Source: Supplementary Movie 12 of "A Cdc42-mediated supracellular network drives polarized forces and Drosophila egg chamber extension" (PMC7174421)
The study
The authors use live imaging, genetics, optogenetics and laser cutting to ask how actin and myosin networks in the follicle cells, the single-layered epithelium around the Drosophila egg chamber, produce forces, and what the small GTPase Cdc42 does in this.

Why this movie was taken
It is one of the tissue-scale laser cuts used to probe tension in the network at the basal side of follicle cells, at stages 9-10. An infrared femtosecond laser cuts this network along a line parallel to the dorsal-ventral axis; the paper gives a line length of 100 µm, about ten cells. This is a control egg chamber without the Cdc42 dominant-negative transgene. Red is MyoII-mCherry (myosin II regulatory light chain). Green is mCD8GFP, a membrane marker made only in scattered clones of cells. Single panel, basal view. The clock reads minutes and seconds, 00:00 to 01:01, with 62 frames, so about 1 s apart. Scale bar 10 µm. Axes and the moment of the cut are not labelled.

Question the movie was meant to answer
How does the basal myosin network respond to a long cut along the dorsal-ventral axis; does it move, in which direction and how fast?

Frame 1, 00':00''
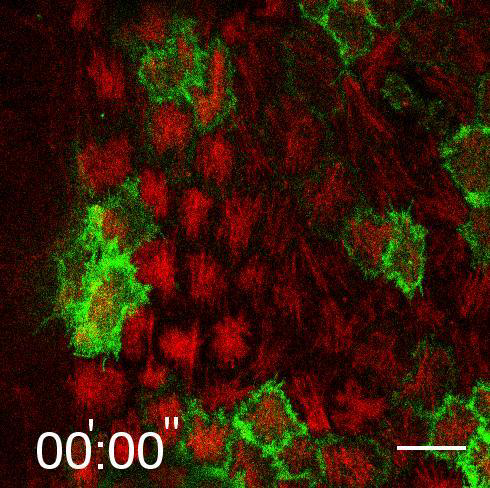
This is the basal side of the follicular epithelium, the single cell layer that encases the germline and rests on a basement membrane. Each cell carries an actomyosin array just inside its basal membrane. From other work, its stress fibres run mostly around the egg chamber's circumference, their myosin rises and falls over minutes, and their tension, carried through adhesions to matrix and neighbours, helps restrain widening so that the chamber elongates. A cut across about ten cells asks whether these arrays form one tensed sheet: if so, the flanking myosin should spring away from the line, at a speed set by tension relative to drag.

No wound or scar is evident, so the network looks intact, though the cut is not marked. Myosin is uneven between cells: towards one side, many hold dense, compact patches separated by dark gaps, while elsewhere the signal is weaker and drawn into fine fibres. The dense cells are probably in a high phase of their cycle, or differ regionally; one frame cannot tell. Fibres in the dense group mostly share one direction, probably dorsal-ventral, but others run obliquely. The mCD8GFP clones outline scattered cells with spiky edges, consistent with basal protrusions, and provide membrane landmarks for judging whether whole cells move with their myosin. Dimming at the far edge probably reflects tissue curving out of focus.

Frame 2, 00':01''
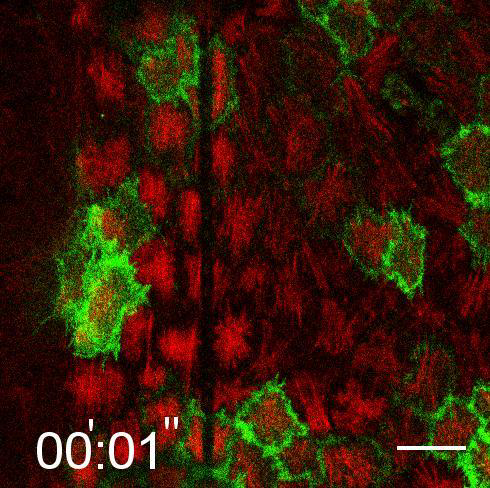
The laser has now cut the basal network, and the network has already begun to spring apart: within this one-second interval a straight, narrow gap, roughly 1.9 µm wide, runs through a column of follicle cells. Both myosin and, where it crosses clones, mCD8GFP are lost along it, so damage or bleaching reaches the membrane too. Because the line follows the dorsal-ventral axis, it supports the earlier guess that fibres in the dense cells run mostly that way. The cut therefore passes largely alongside these fibres, and the opening mainly reports tension carried across them, along the anterior-posterior axis.

Myosin arrays and clone membranes beside the cut shift away from it in opposite directions by about 0.2–0.25 µm on each side, so the mean speed over this second is at least 0.2 µm/s. The shift fades with distance, to about 0.1–0.2 µm some 10 µm away and almost nothing beyond 30 µm. Bleaching could not move these structures, so a tensed network was probably severed. Most of the gap is still the laser's own footprint, with myosin patches on the line trimmed to strips along its edges.

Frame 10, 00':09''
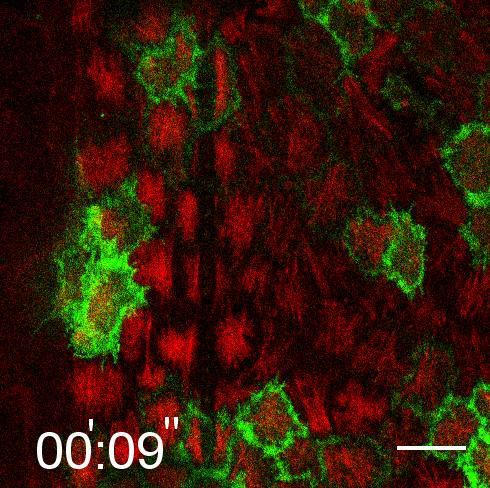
The severed basal network keeps relaxing, but far more slowly than in the first second. Arrays on both sides of the cut move away from it along the presumed anterior-posterior axis: those a few micrometres from it have separated by about 0.7 µm since before the cut, of which about 0.4 µm came in the first second. Speed has fallen from at least 0.2 µm/s per side to about 0.05 in the next second and roughly 0.01 now, an early snap followed by slow relaxation, as expected of a tensed sheet held by drag and elastic anchors. The myosin-free gap is now about 2.6 µm wide. It has widened more than the tissue beside it has moved, because the trimmed strips are also narrowing and losing some myosin at their cut edges. Displacement still fades over a few cells.

Membrane and myosin now diverge. mCD8GFP began to reappear across the line in cut clones by 00:02 and has kept rising, nearly to the neighbouring level in one clone, while myosin stays absent. Membrane loss was therefore probably mainly bleaching, refilled by lateral diffusion, though rapid resealing is possible.

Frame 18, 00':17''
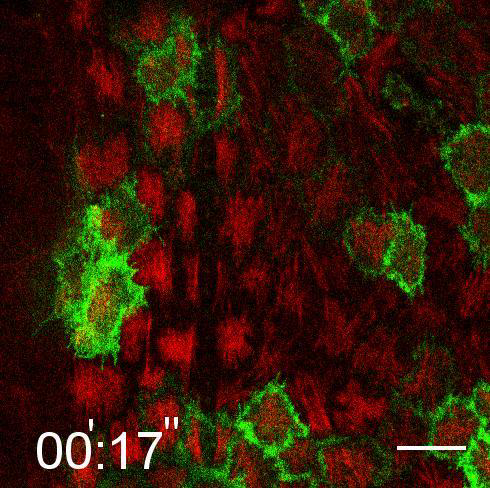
The cut network is still relaxing but has slowed. Arrays a few micrometres from the line have separated by only about another 0.1 µm, to about 0.8 µm in total, or roughly 0.006 µm/s per side, and the myosin-free gap has reached about 2.8 µm. A decline like this fits a viscoelastic sheet whose released tension is being spent against drag and taken up by basement-membrane adhesions and uncut fibres. Movement still fades with distance: clones more than about 30 µm away shift by less than 0.1 µm.

The cut cells show no clear repair response. Myosin neither refills the gap nor builds up along its margins. The strips beside it persist as separate fibres, but they have lost about a quarter to a third of their early myosin signal, against about a tenth or less in most arrays farther away, so bleaching alone does not explain it. Severed arrays are probably shedding myosin or disassembling now that they carry less load. mCD8GFP has meanwhile returned to about the level of the adjoining membrane in both cut clones.

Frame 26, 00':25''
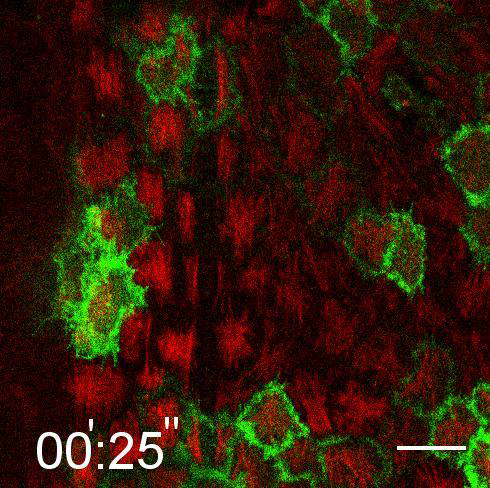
The cut network keeps creeping apart rather than settling. Arrays a few micrometres from the line separate by nearly another 0.1 µm, to almost 0.9 µm in total, still about 0.005–0.006 µm/s per side, and the gap is now about 3.0 µm wide. About half of the separation so far came in the first two to three seconds, so a fast elastic release is being followed by a slow phase. Such creep suggests viscous yielding of adhesions or fibres under the remaining pull, with elastic restraint from the basement membrane and uncut fibres probably keeping it small.

The severed cells still show no myosin repair: myosin neither re-enters the gap nor gathers along its margins. The cut strips continue to fade, having lost about a third to a half of their myosin while arrays farther away lost about 5–15%. One dense array bordering the gap is also falling, by about a third. mCD8GFP spans the line in cut clones, and a bright spot of it appears beside the gap in one of them at about 00:21, possibly membrane being internalised or folded there.

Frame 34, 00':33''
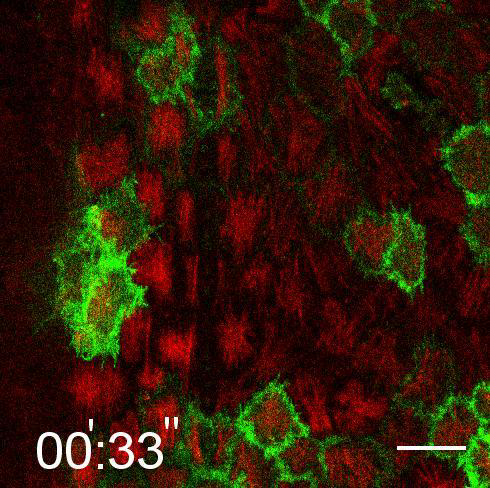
The cut network is still opening, very slowly: arrays a few micrometres from the line have separated by about 0.94 µm in total, a gain of some 0.05 µm in eight seconds, or about 0.003 µm/s per side. The gap averages about 3.2 µm. The motion is too small to see between neighbouring frames, but the two sides move in opposite directions all along the line. Elastic restraint, probably from basement-membrane adhesions and uncut fibres, therefore seems to take most of the load while slow creep continues.

The flanking cells keep recognisable myosin patches and strips, so cutting beside these arrays did not make them collapse; most fibres parallel to the line probably remain anchored at their ends. Yet the cut strips have now lost roughly 40–55% of their myosin, and one dense patch facing the gap about 40%, while its partner across the cut lost under 20%, much like arrays farther away. Myosin still neither re-enters the gap nor concentrates along it. mCD8GFP spans it at about the level of the surrounding membrane, so the cell surface there is probably still in focus and myosin itself is lost.

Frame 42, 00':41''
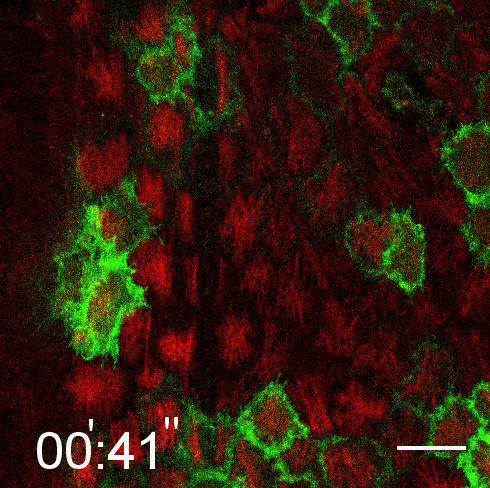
The cut network continues the same slow creep: arrays a few micrometres from the line have separated by about 1.0 µm in total, gaining some 0.05 µm in eight seconds, or about 0.003 µm/s per side, and the gap averages just over 3.2 µm. The rate no longer falls noticeably, so released tension across the fibres is not yet fully balanced, although basement-membrane adhesions and uncut fibres probably hold most of it.

Myosin still neither refills the gap nor lines its margins, while mCD8GFP spans it in cut clones. In other wounded epithelia, actomyosin repair structures usually take minutes to assemble, so their absence here does not show that repair fails. The cut strips have kept only about half or less of their early myosin, compared with about four-fifths or more in arrays farther away. That spatial difference argues for real myosin loss near the cut, probably from severed and unloaded fibres, on top of a general bleaching.

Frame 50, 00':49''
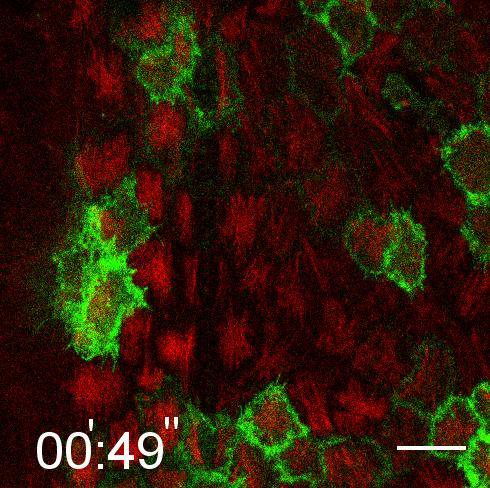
The severed network goes on creeping apart at about 0.004 µm/s per side: arrays a few micrometres from the line have separated by about 1.06 µm in total, and the gap averages about 3.35 µm. The slow phase has held a similar rate for nearly half a minute, so the sheet behaves less like a spring that has stopped than like one whose anchors or fibres yield slowly. Whether basement-membrane adhesions or uncut fibres set that rate cannot be told.

Myosin still neither refills the cut nor lines its margins, and mCD8GFP spans it in the cut clones. The patch facing the gap on one side has steadily faded to about half its early myosin, while its partner across the cut keeps about three-quarters, close to arrays farther away. The difference is well above flicker. The cut strips have faded at least as much on both sides of the line, so loss of load or laser damage is a likely cause, but in this patch a natural low-myosin phase could also contribute, since these arrays cycle over minutes in other work.

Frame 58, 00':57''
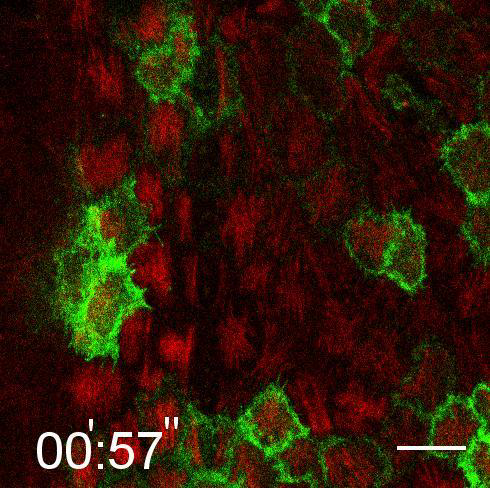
The severed network is still opening slowly, at about 0.004 µm/s per side; arrays a few micrometres from the line have separated by about 1.1 µm in total and the gap averages about 3.5 µm. Taken together, this cut released a small retraction along the presumed anterior-posterior axis: an initial recoil of at least 0.2 µm/s per side in the first second, then rapid slowing and a long creep, with about 70% of the separation reached by 00:17. Displacement fades over about 15–20 µm, two cells or so. Tension across the fibres is therefore probably modest or strongly restrained by basement-membrane adhesions; tension along the fibres remains untested here, because the cut ran largely beside them. A review of such experiments reports much faster recoil when the line is cut across the fibres (PMC7961075).

Myosin still neither refills the gap nor lines its margins, while mCD8GFP spans it in cut clones. Arrays farther away have faded by about a fifth to a quarter, as bleaching would do everywhere, but cut strips have lost more than half of their myosin, so the severed arrays are probably disassembling.

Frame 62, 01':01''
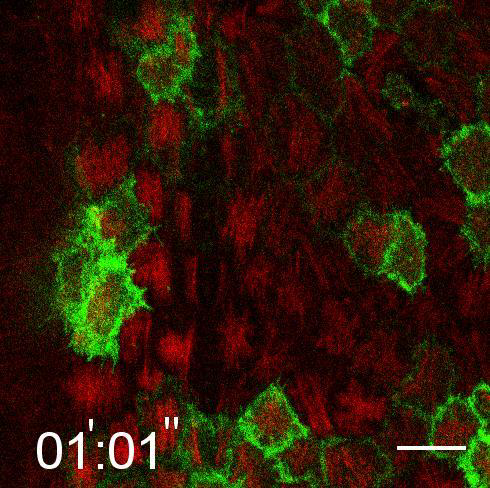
The severed network shows little further change in these last four seconds: a creep of a few thousandths of a micrometre per second, as seen before, would move each side by only about 0.02 µm, too little to resolve. Arrays a few micrometres from the line end about 1.1 µm farther apart than before the cut, and the gap averages about 3.5 µm. The fading of the cut strips and of one patch facing the gap persists; it built up steadily over the minute and exceeds that of arrays farther away, so it is more than flicker or bleaching.

Myosin still neither re-enters the gap nor lines its margins, while mCD8GFP spans it in the cut clones. The cells' membranes therefore appear continuous over a basal array that remains interrupted and is weakened along its edges, while the less affected arrays beyond probably stay anchored to the basement membrane. Whether the cells later rebuild fibres across the line, or pull it closed over minutes, lies beyond this movie.

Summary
Each follicle cell carries a myosin array inside its basal membrane, linked through adhesions to the basement membrane and neighbouring cells. Cutting a tensed network should make its flanks retract until drag and elastic restraint balance the pull. At 00:00 the network looked intact, with dense patches in some cells and fine fibres elsewhere. By 00:01 the laser had opened a gap of about 1.9 µm, largely parallel to the dense cells' fibres, and flanking arrays had already sprung back by about 0.2 µm on each side. Arrays a few micrometres from the line were about 0.4 µm farther apart at 00:01, 0.7 µm at 00:09, 0.8 µm at 00:17 and 1.1 µm at 01:01, so a fast recoil gave way to a slow creep without a clear plateau. The myosin-free gap widened more, to about 3.5 µm, because the trimmed strips also narrowed and faded. They lost more than half of their myosin, against about a fifth to a quarter in most arrays farther away. Myosin neither refilled the gap nor lined it, but mCD8GFP began to reappear across cut clones by 00:02 and matched the adjoining membrane by about 00:17.

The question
Largely answered for this egg chamber. The basal myosin network moves away from the cut on both sides, perpendicular to it and so along the presumed anterior-posterior axis. Mean speed was at least 0.2 µm/s per side in the first second, about 0.05 in the next, about 0.006 around 00:09–00:17, and 0.003–0.005 thereafter. One-second sampling averages the true initial recoil. In the same study's companion movie, a control cut parallel to the anterior-posterior axis, across the fibres, opened about 11 µm within a second and over 40 µm by a minute. This fits the reported higher tension along the dorsal-ventral axis (PMC7961075). Speed reflects tension relative to drag, so one control cannot give absolute tension or Cdc42's role.

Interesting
1. Displacement fades gradually: about 0.55 µm per side near the cut, 0.2–0.4 µm at 15–20 µm, and under 0.1 µm beyond about 30 µm. Matrix adhesion may screen force transmission. Fairly sure of the fading, unsure of the cause; repeat after reducing integrin adhesion or digesting collagen IV.

2. mCD8GFP refills over seconds but myosin stays absent for a minute, and a bright membrane spot appears beside the gap in one cut clone at about 00:21. The laser probably severed the cortex while membrane was merely bleached, although rapid resealing is possible. Fairly sure of the contrast, not its cause; compare matched low-power bleaching, add an actin marker and a leakage dye, and record for minutes.

3. Trimmed strips on both sides survive as fibres yet lose myosin well beyond bleaching, as does one dense patch facing the gap. Loss of load may let severed arrays disassemble; laser damage or, in that patch, a natural low phase are alternatives. Sure of the excess loss, tentative on mechanism; image actin and myosin with talin or paxillin in cut, bleached and untouched cells.

